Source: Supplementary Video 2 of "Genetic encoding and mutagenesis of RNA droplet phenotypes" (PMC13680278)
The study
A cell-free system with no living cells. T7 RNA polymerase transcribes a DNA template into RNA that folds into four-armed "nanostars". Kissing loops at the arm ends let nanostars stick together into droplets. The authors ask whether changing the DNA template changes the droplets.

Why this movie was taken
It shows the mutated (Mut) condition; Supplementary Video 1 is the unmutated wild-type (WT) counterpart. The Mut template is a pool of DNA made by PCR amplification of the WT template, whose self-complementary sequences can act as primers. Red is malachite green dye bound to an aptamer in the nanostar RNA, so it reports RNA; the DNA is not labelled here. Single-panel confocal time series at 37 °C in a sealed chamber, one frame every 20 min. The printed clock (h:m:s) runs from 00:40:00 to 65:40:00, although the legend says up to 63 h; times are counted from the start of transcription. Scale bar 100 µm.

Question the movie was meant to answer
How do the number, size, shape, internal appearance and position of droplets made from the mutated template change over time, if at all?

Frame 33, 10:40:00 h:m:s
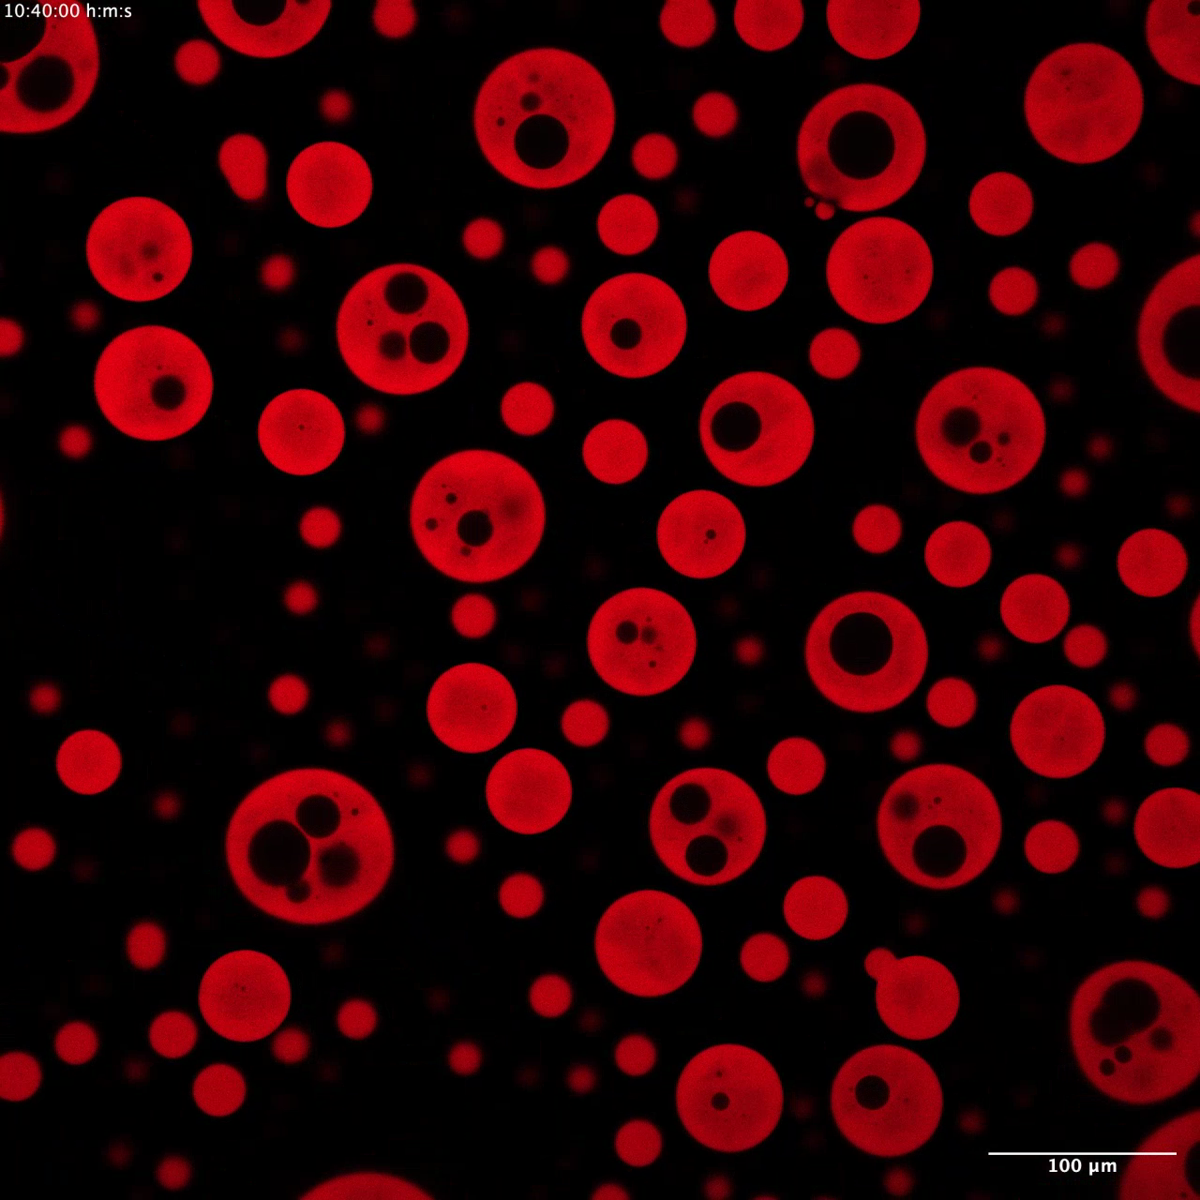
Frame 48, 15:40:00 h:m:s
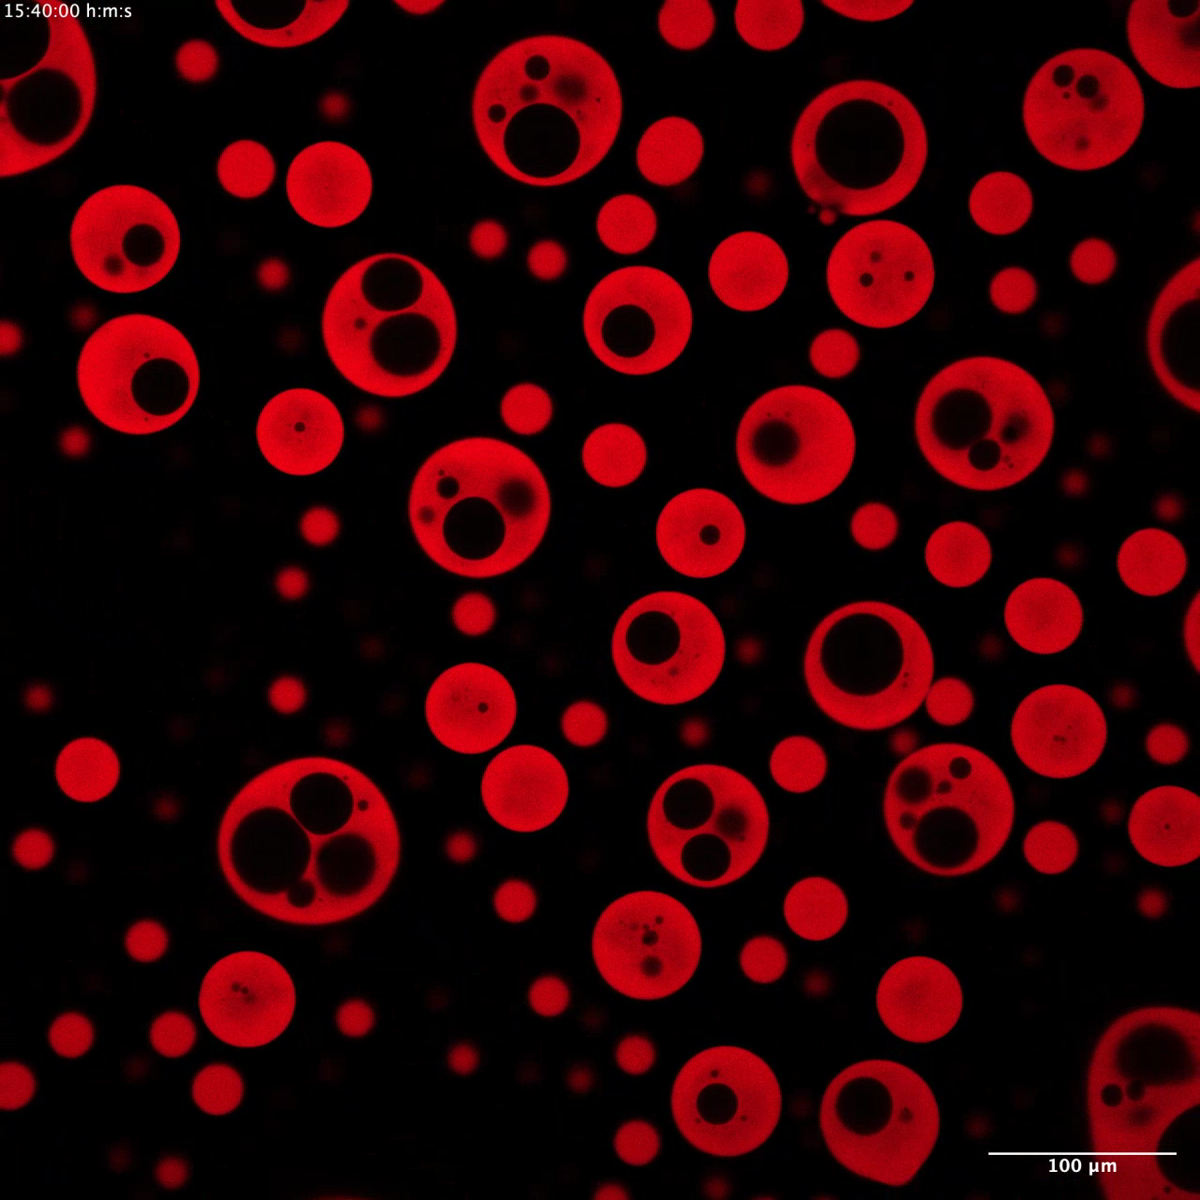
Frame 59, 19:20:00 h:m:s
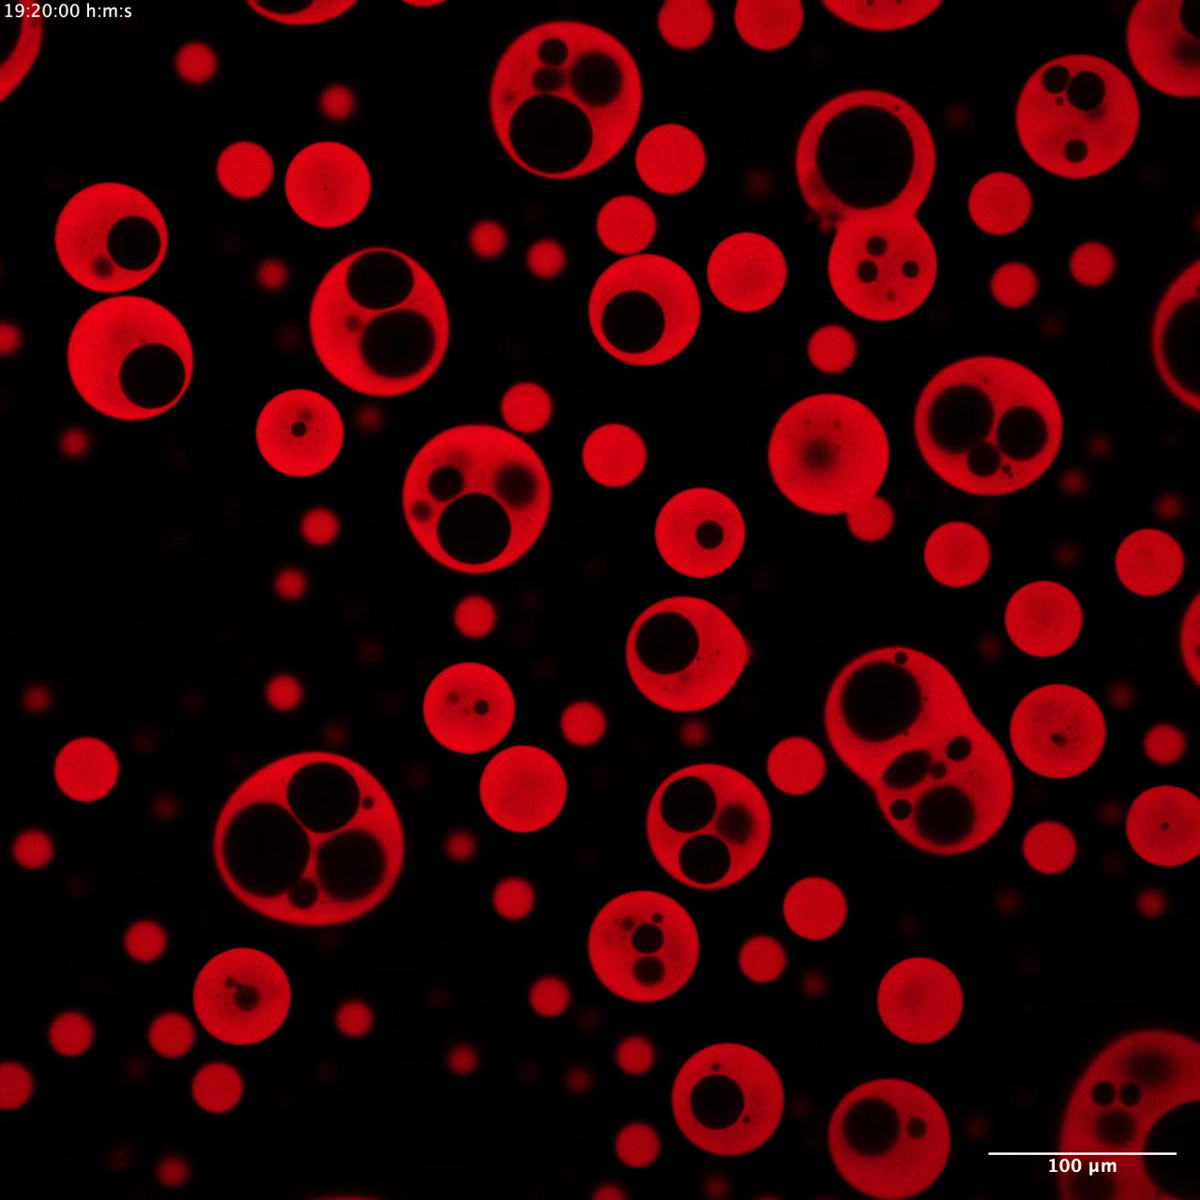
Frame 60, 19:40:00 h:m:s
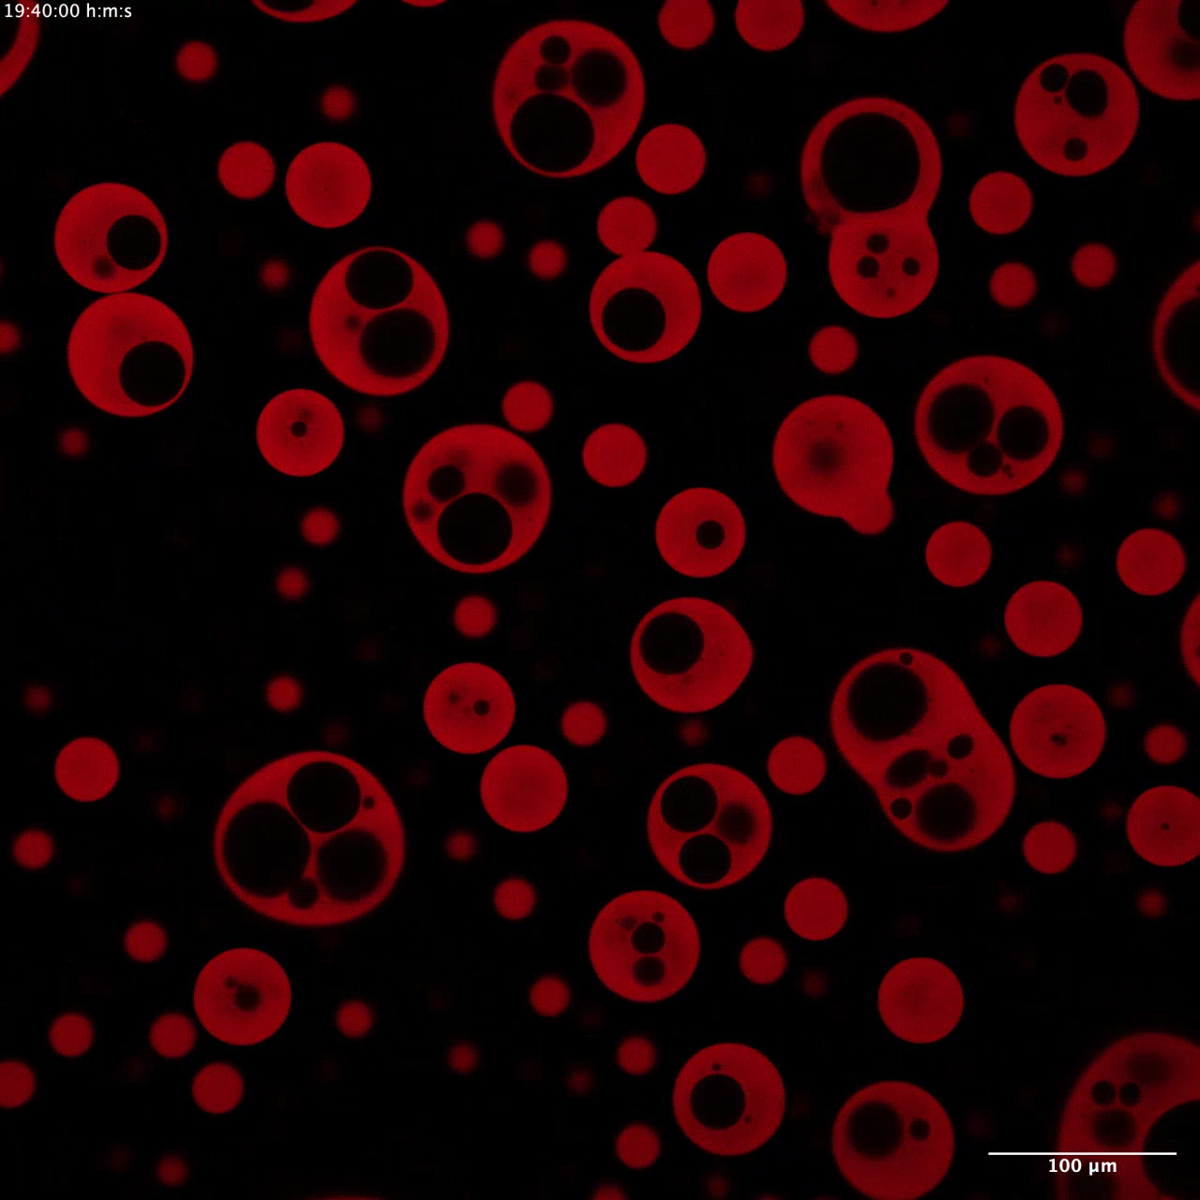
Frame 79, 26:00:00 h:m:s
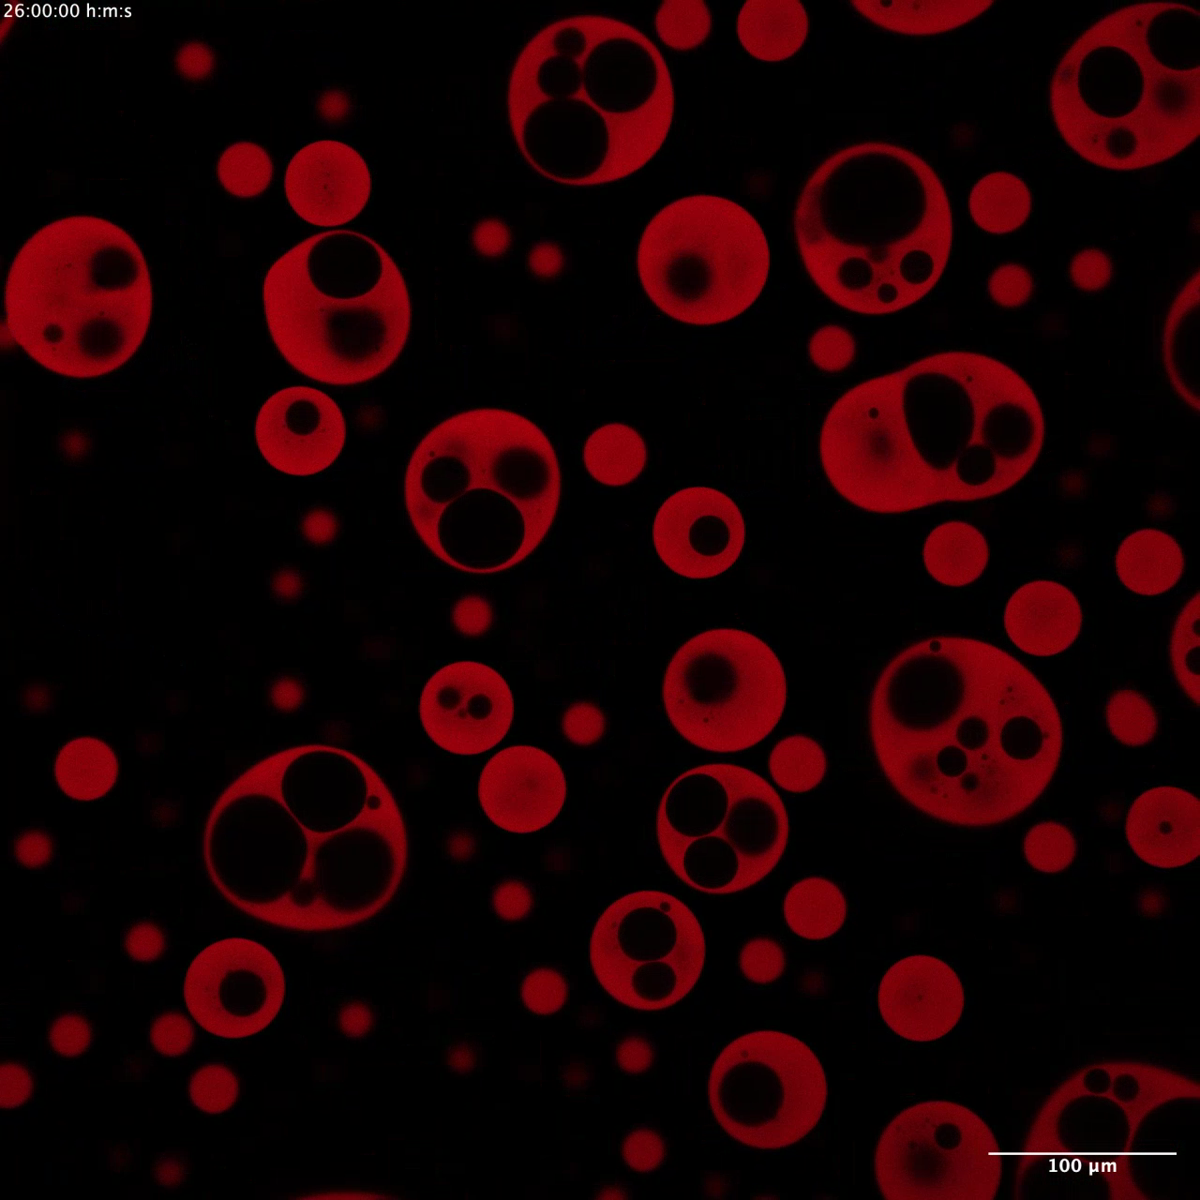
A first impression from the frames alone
Voids inflate by taking in solution, perhaps at a roughly constant volume rate that needs a continuing solute source. The notes measure a void going from about 6 to 32 µm and its host from 47 to 52 µm (10:40-43:00). Recomputing RNA-shell volume from these rounded widths gives a rise of about 4%, not the under-1% in the summary, but rounding errors alone are about that large. Conservation is therefore plausible but not proven to 1%. As spheres, the void gains about 500 µm³ per hour. A comparable void going from 32 to 35 µm (43:20-51:40) gains about 600 µm³ per hour, with large error. A fixed trapped solute relaxing to equilibrium should slow down, whereas a steady rate would suggest solute still being made or released inside, such as RNA fragments or transcription by-products. That is a guess, because neither DNA nor enzyme is visible.

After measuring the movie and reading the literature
Hollow RNA droplets swell while their RNA stays constant
In 9 of 12 measured stretches (8 droplets), a cavity growing in a mutant RNA droplet swelled the whole droplet by about the cavity's own volume, so the cavity fills mainly from outside; what draws the liquid in was not tested, and the filling rate does not reveal whether a source keeps running.

The driving force could not be tested: there is no z-stack, osmotic shift or solute label, and essentially one field in one plane. What can be tested is where the void's volume comes from. A droplet that squeezes liquid out of its own dense RNA keeps its size; one that takes liquid in swells.

I counted windows with one dominant void, no merger and no void jump. Of 12 such windows, 9 (8 droplets) have the host gaining 0.86-1.20 of the void's gain; the other 3 gain more (1.32, 1.59, 1.84), and none is near zero. The shell stays within 3% in 8 of 12; the worst exceptions are +12.5% and +23.2% in one droplet. In the cleanest droplet, B, the shell is 56,131 ± 213 µm3 from 19:40 while the void reaches 28% of the host. Focus drifts, but correcting it moves B's diameter by at most 0.24 µm. Large WT droplets stay within about 1% in diameter. Liquid intake is therefore well supported for these droplets; multi-void droplets cannot be balanced in one plane.

The rate claim is mixed. Over its whole life B's void rate rises from 238 to 690 µm3/h and falls to 546, and the separately measured host follows. Yet between 20 and 52 h it varies only about ±13%, and in 4 of 9 balanced windows host rates stay within 1.3-fold. A steady stretch does not demand a continuing source, since a finite pool draining slowly from a viscous shell could give one. The authors' WT2 assay saturates near 16 h, before B's fastest growth.

An excess trapped solute is likely but inferred. RNase inhibitor does not prevent vacuoles, and WT has none at 13 days, though neither measures growth. One unexpected lead is Supp. Fig. 7b: in 4 of 4 profiles the DNA-label signal is higher inside vacuoles than outside, although the authors do not see DNA there. Out-of-focus light or free dye may explain it.

The paper reports growing vacuole area for 50 h and, in Supp. Fig. 20, assumes RNA content is conserved, in terms of area. The movie turns that into a measurement and favours volume: B's RNA area falls about 27%. Osmotic vacuole filling with host swelling is known in enzyme-cut DNA nanostar droplets (PMC10275875). What remains new is the volume balance over days without added nuclease. Z-stacks, osmotic shifts and labelled mutant RNA and DNA would decide the cause.

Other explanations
1. Constant rate needing a continuing source: the rate part holds for some stretches (host rate within 1.3-fold in 4 of 9 windows) and fails for B overall. The inference fails because a slowly draining finite pool can look steady. About 15% that a continuing source is the cause. 
2. Solute fixed in the void from birth: about 5%; B accelerates first. 
3. Internal demixing alone: about 3% for the growth phase; predicts slope 0 and B losing about 35% of its shell; 0 of 12 windows are near 0. One window (slope 0.86, shell -5.3%) allows a small share. This does not test the paper's onset mechanism. 
4. Focal drift or off-plane voids: drift is real, correction to B at most 0.24 µm. About 4% as the whole cause. Off-plane or undetected voids likely explain slopes above 1.3 (inference). 
5. Fusion or added RNA: explains A's jump and shell growth before 20 h; may contribute to the three high-slope windows. 
6. RNase fragments: about 10%. Vacuoles form in all 5 of 5 fields with RNase inhibitor, one experiment; WT has none after 13 days, one experiment. Neither control measures growth rate.

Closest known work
PMC10275875 (opened by passages), nearest: DNA nanostar droplets cut by restriction enzymes; vacuole growth with host swelling, explained by osmotic pressure of trapped fragments. Differs: added enzyme, minutes, 2-32 nm/s, linear radius, popping, degrading host. Here: no added nuclease, days, at most about 0.17 nm/s, radius growth slows in B. Left as new: the measured volume balance and near-constant shell in these RNA droplets. 
PMC11567899 (opened by passages): bubbles in RNA condensates ascribed to nucleases or light; no volume balance in the passages read. 
PMC13680278: source, opened; assumes RNA conservation. 
PMC11289419, PMC12887606, PMC10907372: search results only, not opened.

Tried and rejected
Constant-rate and saturating fits for B (the saturating fit collapsed to the line). Droplet A as unfused. Volume balance with several voids in view (excluded windows -1.38 to 5.92). Late Video 6 frames, where apparent shell rises. Size exponents of 7-8, confounded by onset time. Void interior brightness, because display black is at or near zero. My earlier statement that the steady rate is simply refuted: narrowed after a check.

